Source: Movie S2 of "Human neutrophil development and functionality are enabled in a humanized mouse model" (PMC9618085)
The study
The authors engraft human fetal liver CD34+ blood stem and progenitor cells into immunodeficient MISTRGGR-/- mice, in which mouse G-CSF is replaced by human G-CSF and the mouse G-CSF receptor is deleted, and test the human neutrophils that arise in them.

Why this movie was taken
It is part of an ex vivo chemotaxis test. By file number and legend (Movies S1-2), the cells are human neutrophils isolated from the bone marrow of engrafted MISTRGGR-/- mice; Movies S3-4 show the comparison cells from fresh human bone marrow. No label in the frames confirms this. Single panel, transmitted-light view of an EZ-TAXIScan chamber at 37 °C; no fluorescent marker is described. About 10,000 neutrophils were loaded into the lower reservoir and 1 µl of 1 µM IL-8 into the upper reservoir. Images every 30 s for 20 min; no clock or scale bar is shown.

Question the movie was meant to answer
How do these cells behave when IL-8 is placed on the opposite side of the chamber, and in what direction and at what speed do any of them move?

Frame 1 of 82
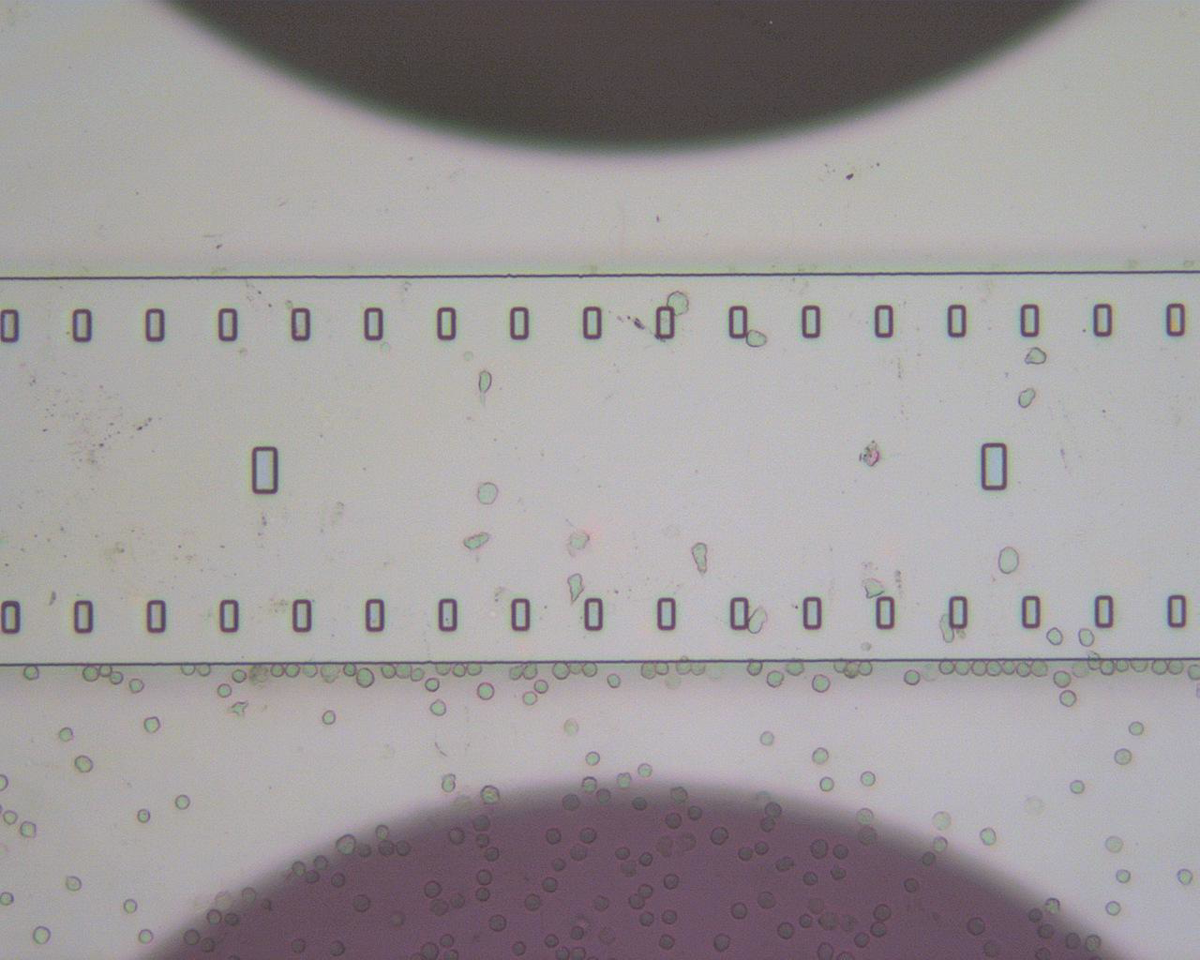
These are probably human neutrophils, grown in engrafted mice and taken from the bone marrow. Mature neutrophils normally sense IL-8 through CXCR1 and CXCR2, Gi-coupled receptors. In other work, a slightly higher receptor occupancy on one side drives Rac-dependent actin assembly into a leading front there, while RhoA and myosin II contract the rear, so the cell crawls up the gradient. Maturing marrow cells gain CXCR2 and motility late, so this assay tests whether the cells have acquired a working sensing and crawling machinery.

The cells start in the lower reservoir and IL-8 diffuses from the opposite one, across a shallow terrace that the cells must crawl through. Most cells are still round and unpolarised, settled in the reservoir, and many line the terrace entrance, where the loading procedure normally collects them. About fifteen are already on the terrace. Several of these are elongated or tapered, which suggests polarity, while others are rounder and broader than the reservoir cells, probably because the low ceiling flattens them. A few already lie near the IL-8 side. They may have responded before recording began or been carried in during loading; a single frame cannot separate these, nor show direction or speed.

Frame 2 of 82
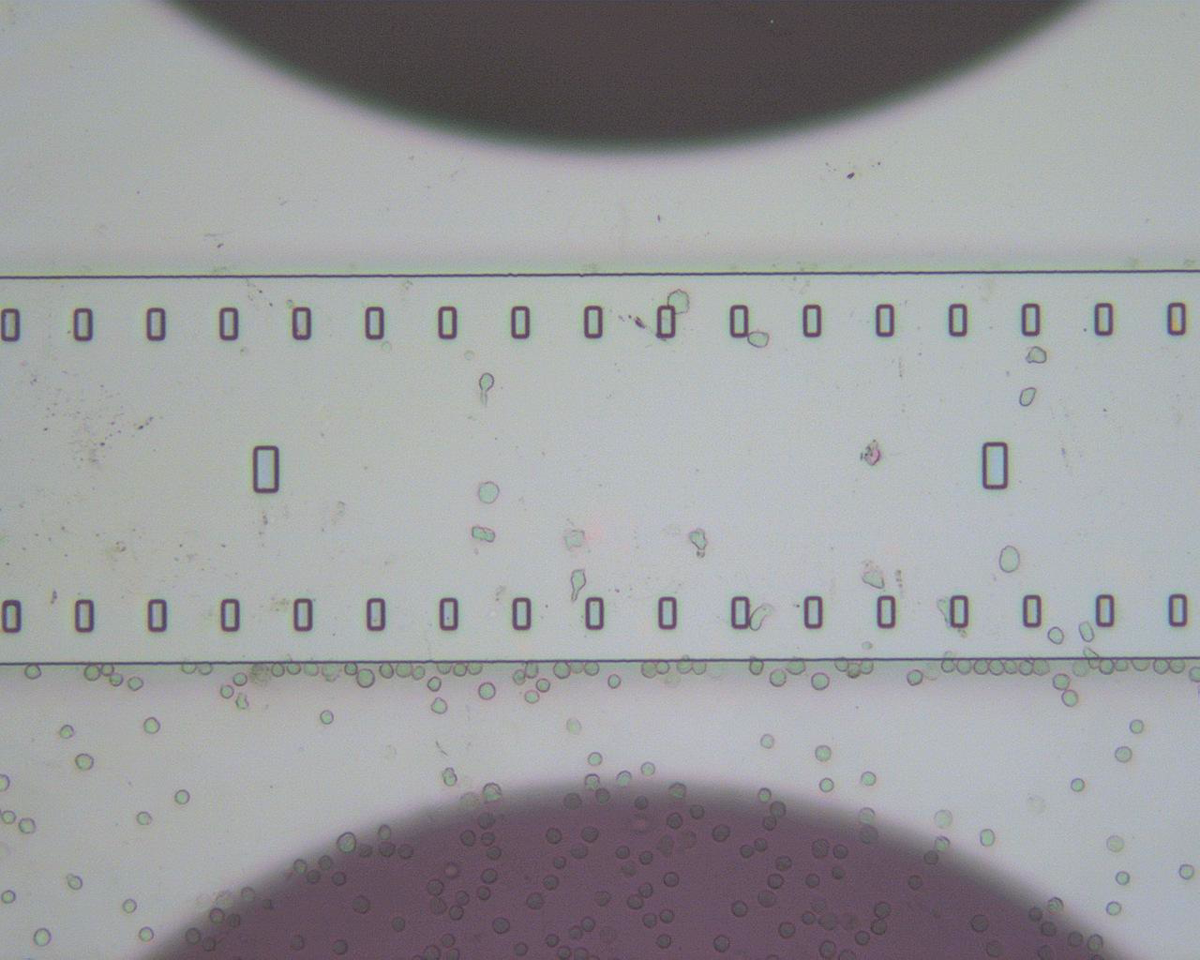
Several neutrophils on the lower half of the terrace are crawling toward the IL-8 side, while others there, and nearly all the reservoir cells, stay put. The fastest, near mid-terrace, advances roughly one cell diameter in 30 s, with its broad end leading and a small knob trailing. A few others advance less. One near the entrance spreads a thin, ruffled edge up-gradient, and another keeps a tapered tail toward the reservoir. This front-rear arrangement fits actin-driven protrusion at the leading edge and myosin II contraction at the rear, though neither is labelled. At the entrance, one cell appears to be squeezing in from the reservoir.

Cells nearest the IL-8 side barely move, though one rounds up its body while keeping a thin tail that may still be attached. The large rounded cells also stay in place. These cells could be pausing, less responsive or desensitised by high IL-8. One interval cannot distinguish directed migration from random movement.

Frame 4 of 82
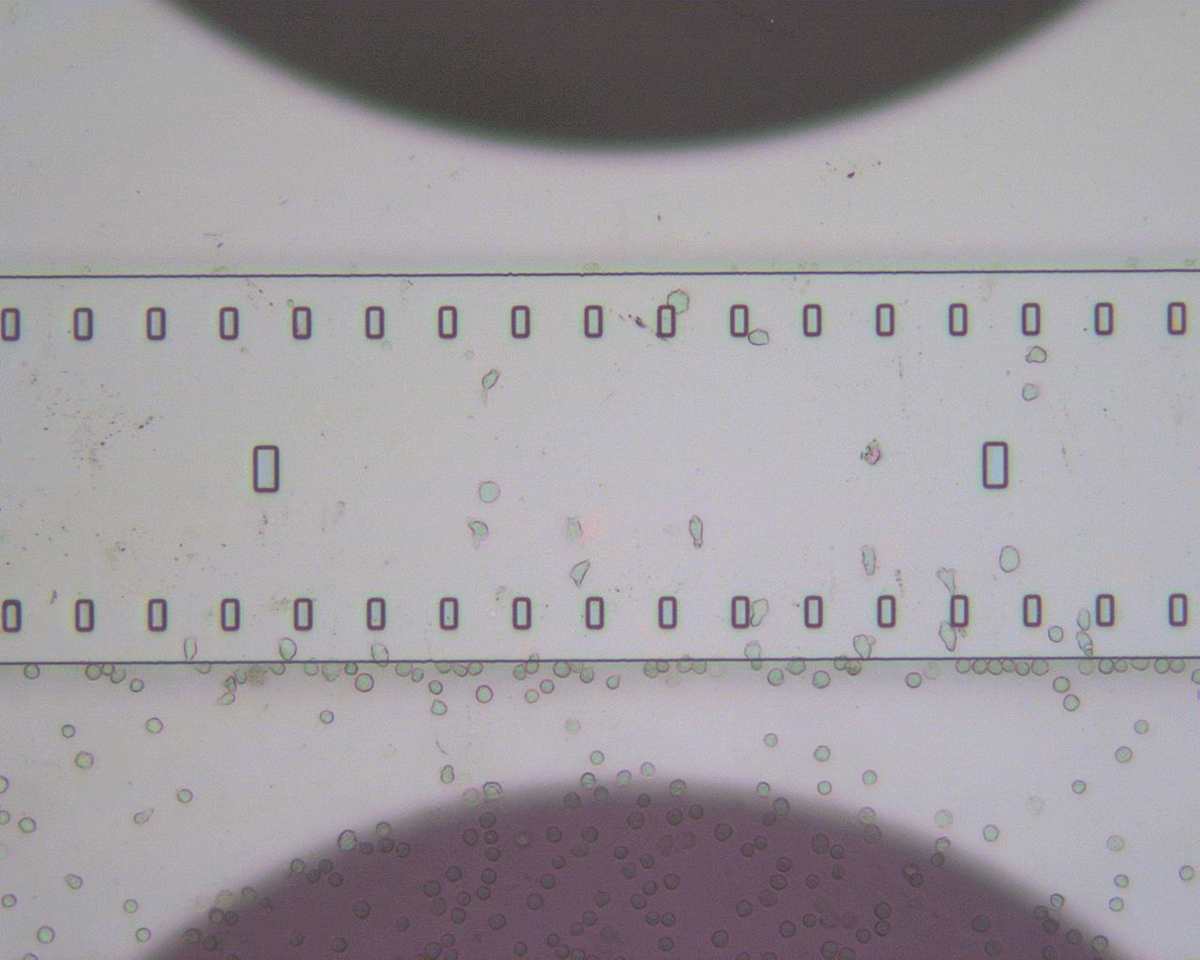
More neutrophils are now leaving the reservoir: about six have newly squeezed under the lip onto the terrace, changing from round to elongated or pear-shaped, several with the broad end leading. Polarisation and entry are therefore happening together, probably as IL-8 reaching the entrance triggers Gi signalling and actin-driven protrusion, although contact with the narrow gap could also promote polarity. Their neighbours along the same edge remain round, so cells facing similar conditions respond unequally, perhaps because maturity or CXCR2 level differs.

Cells just inside the entrance advance up-gradient by about one to two cell diameters in 60 s, roughly 10–20 µm/min if the terrace is the usual 260 µm (PMC5374612). The earlier fastest cell slows to less than one diameter and becomes slimmer, so crawling is uneven. Near IL-8, the tailed cell stretches its body up-gradient but keeps the thin tail, which is probably still attached, so failed rear release may be holding it there.

No clear reversals appear, which favours directed migration, but entry from one side alone would also bias movement this way.

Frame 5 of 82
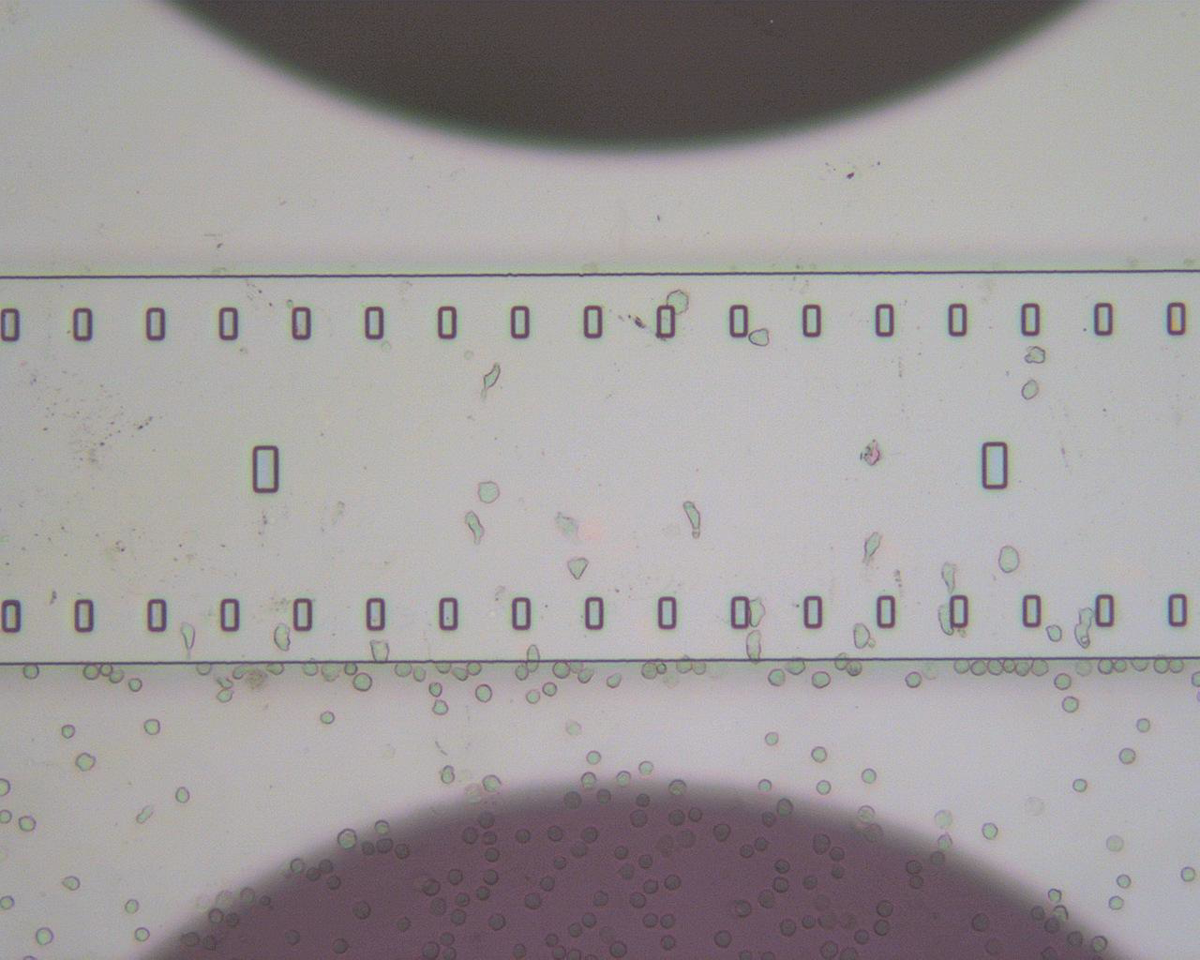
The neutrophils that have just entered are now pulling clear of the lip and crawling toward IL-8. Several entrance cells advance nearly one diameter in 30 s, roughly 10–16 µm/min if the terrace is 260 µm. One leaves the edge with its broad end ahead and a tapered rear, as expected if myosin II is squeezing the back while actin extends the front.

The slim leader near mid-terrace also gains close to a diameter, so its earlier slowing was temporary. A neighbour to its side mainly turns and stretches: its front gains about half a diameter while its rear narrows toward the reservoir, so it is building a front-rear axis before travelling far. Such uneven progress fits repeated cycles of actin-driven protrusion followed by myosin-driven retraction.

Recruitment is slower: one more cell bulges through the entrance, while another has stretched but still straddles it. The large rounded cells and those nearest IL-8 scarcely travel, although one upper cell elongates in place, so it can still polarise.

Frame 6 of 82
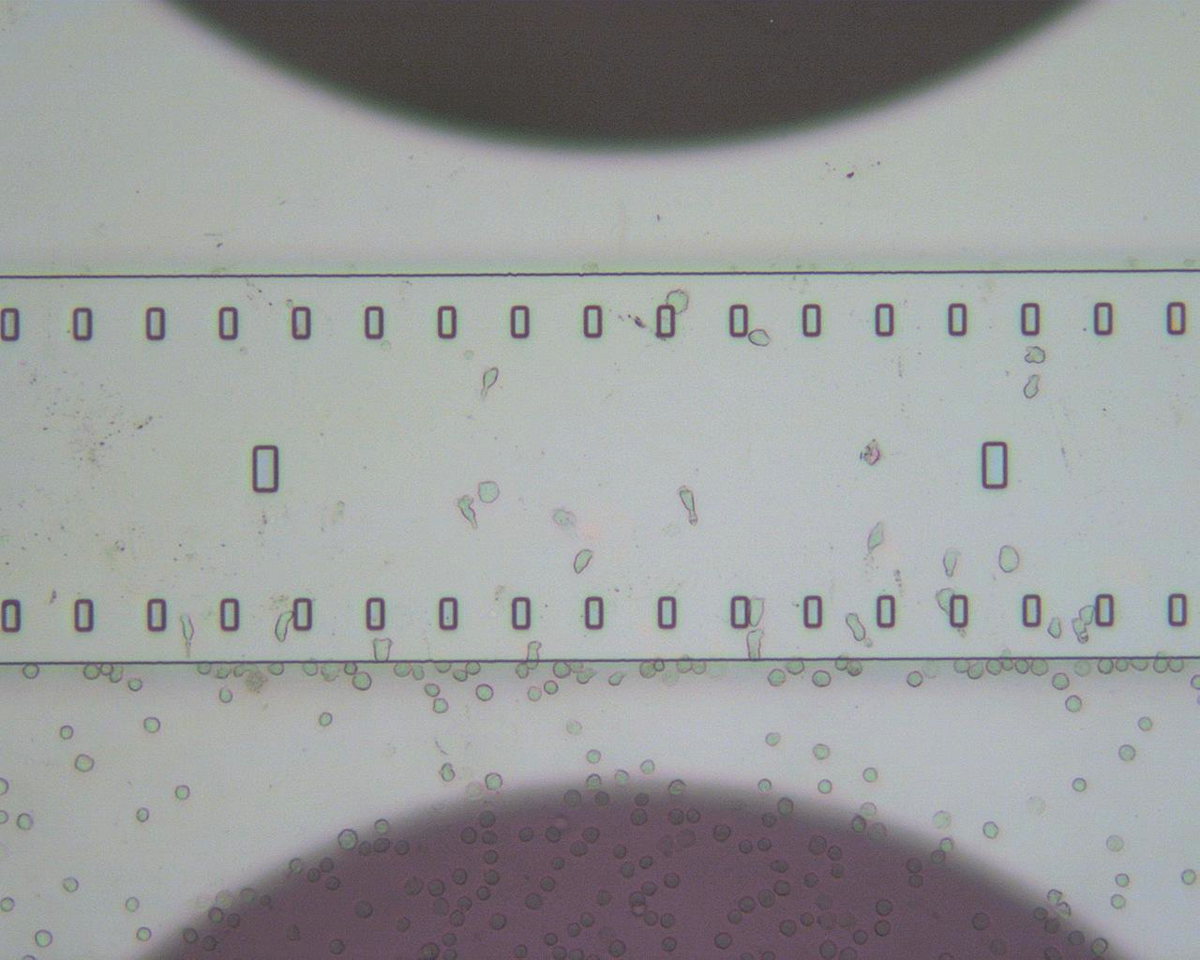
The neutrophils already on the terrace keep crawling toward IL-8, and almost none newly enter. Three separate mid-terrace cells, the slim leader, its neighbour to the side and one on the far flank, each advance close to a diameter, about 15–20 µm/min if the terrace is 260 µm. The leader now has a distinct knobbed tail, as expected of a uropod, where myosin II would squeeze the rear. The neighbour's front has become irregular, probably competing actin protrusions, as it draws level with a large round cell that has not moved. A wedge-shaped cell narrows and gains only half a diameter, moving obliquely.

Entry looks like a slow step: one cell widens its front beyond the lip while held in a waist there, and another stays straddled with a flared edge. Getting the body and stiff nucleus through the gap may be limiting.

Near IL-8, two cells taper toward the reservoir yet hardly travel, so polarity alone does not ensure crawling.

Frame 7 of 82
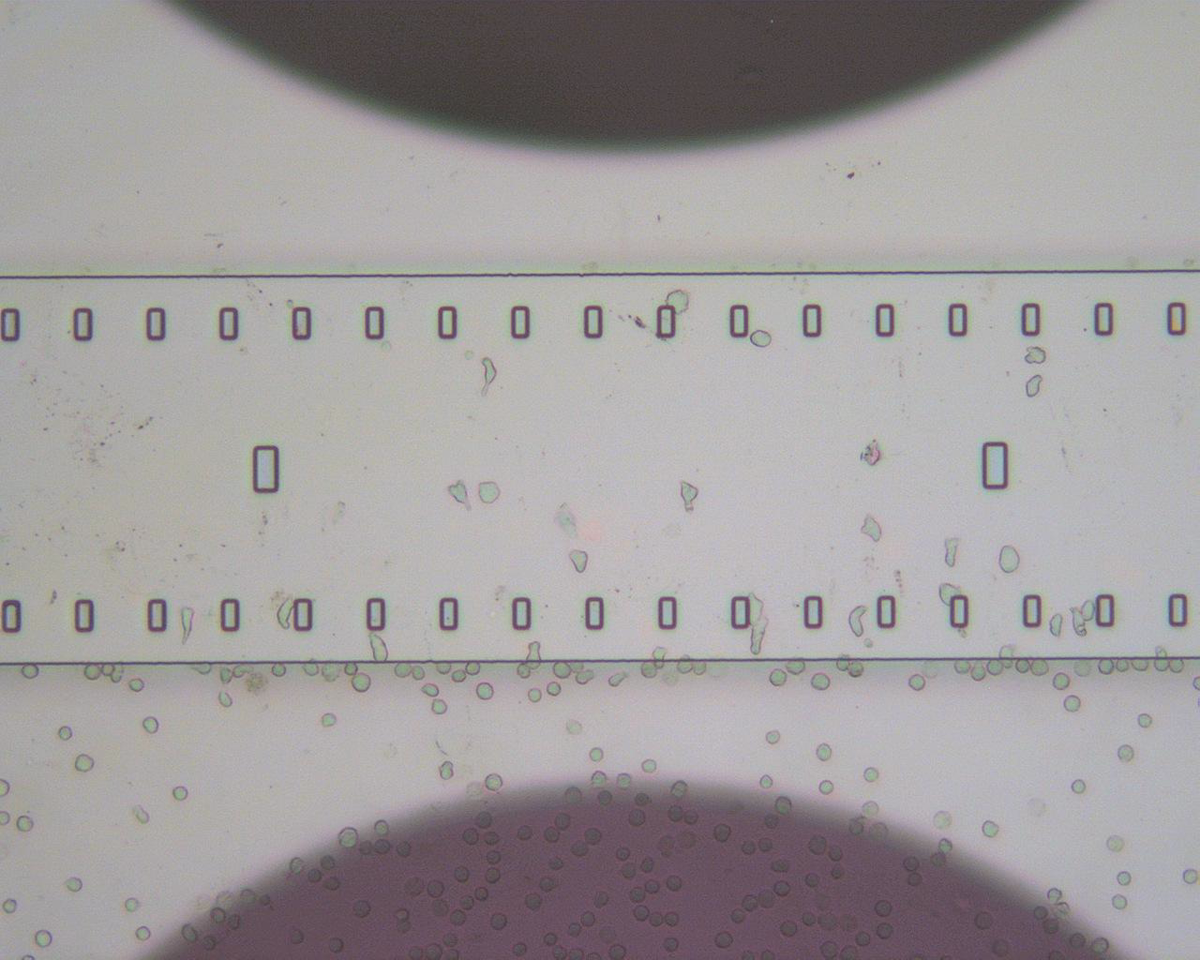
The leading neutrophil is now in a rear-retraction phase: its knobbed tail moves up by about a diameter while the front gains little and broadens, leaving the cell shorter. This probably reflects myosin II contraction following the earlier protrusion. Its neighbour keeps up close to a diameter per interval, roughly 15–20 µm/min on the assumed 260 µm terrace, and passes the still immobile round cell. The wedge-shaped cell mostly turns its broad edge up-gradient with little travel, so reorientation can precede advance.

Recruitment at the entrance strengthens. One straddling cell has pulled its rear free and moves up against the cell ahead, and three more now bulge through at separate places along the lip. Another stays waisted there, its front on the terrace and its body still in the reservoir, so a front that has entered does not guarantee that the rest follows. One cell near a pillar bends into a crescent as it works inward. In the reservoir, two cells away from the lip have also become pointed, so polarity does not need contact with the gap.

Nearer IL-8, one tapered cell extends its front modestly; the others stay put.

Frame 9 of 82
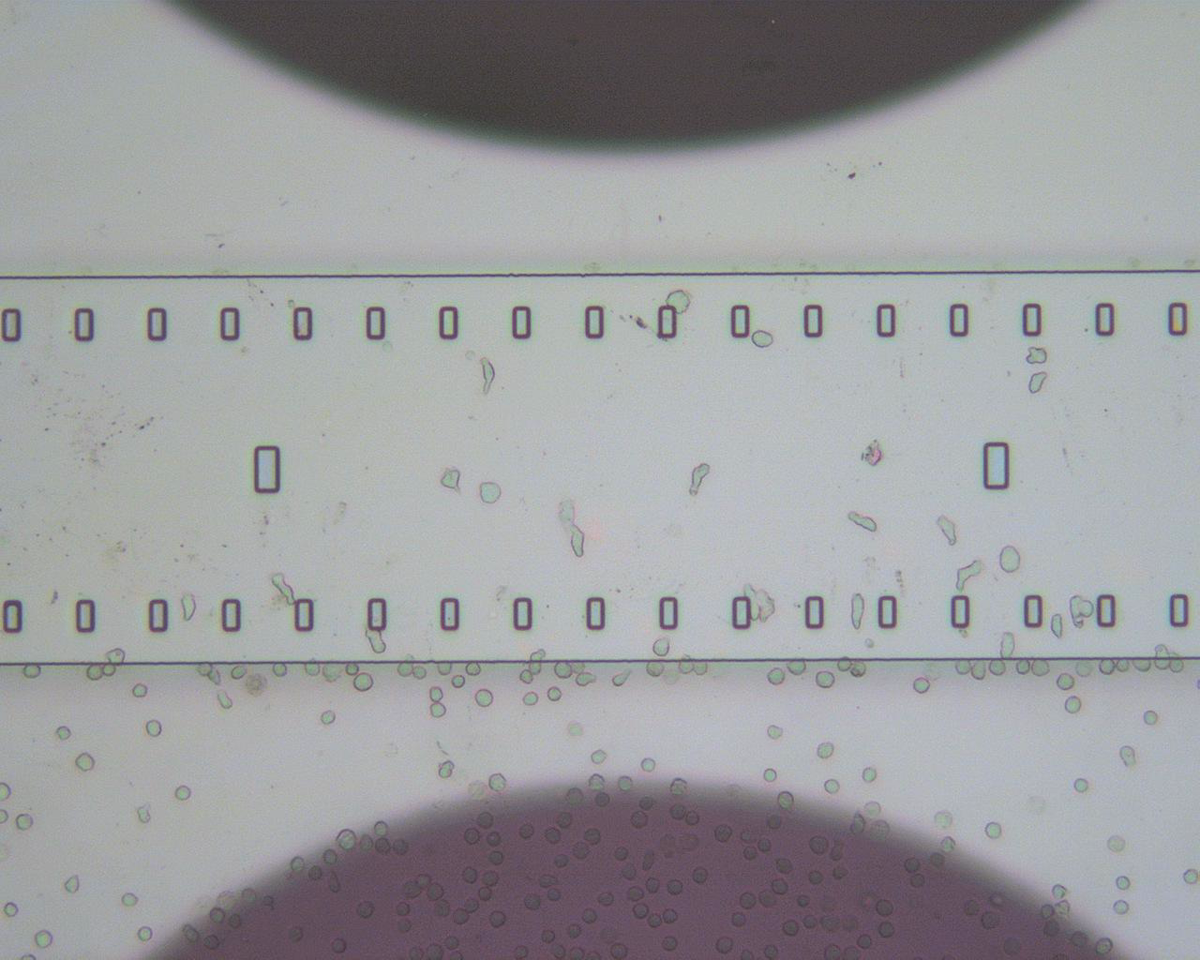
The leading neutrophil switches from rear retraction back to stretching, and its progress slows. It lengthens, still trailing a knobbed tail, and gains only about a diameter in 60 s (roughly 10–13 µm/min on the assumed 260 µm terrace). Its neighbour makes a similar gain, then slows. Behind them, the cells passing the entrance pillars do better: one slips around a pillar, emerges bent and advances obliquely about 18 µm/min, and the cell ahead of it gains about 15 µm/min. Front and rear cells thus alternate fast and slow phases rather than crawling steadily.

The far-flank cell swings broadside to the gradient and drifts sideways with little advance, the clearest lapse in directionality yet, perhaps because a lateral protrusion briefly won. The wedge-shaped cell narrows and begins advancing, so its earlier turn did precede travel.

Entry now both succeeds and fails. Two cells that were at the lip are almost wholly inside and others bulge through, but the waisted cell draws back, so much less of it lies on the terrace. Its front probably lost grip or drive before the body could follow. The cells nearest IL-8 and the large round cells remain essentially in place.

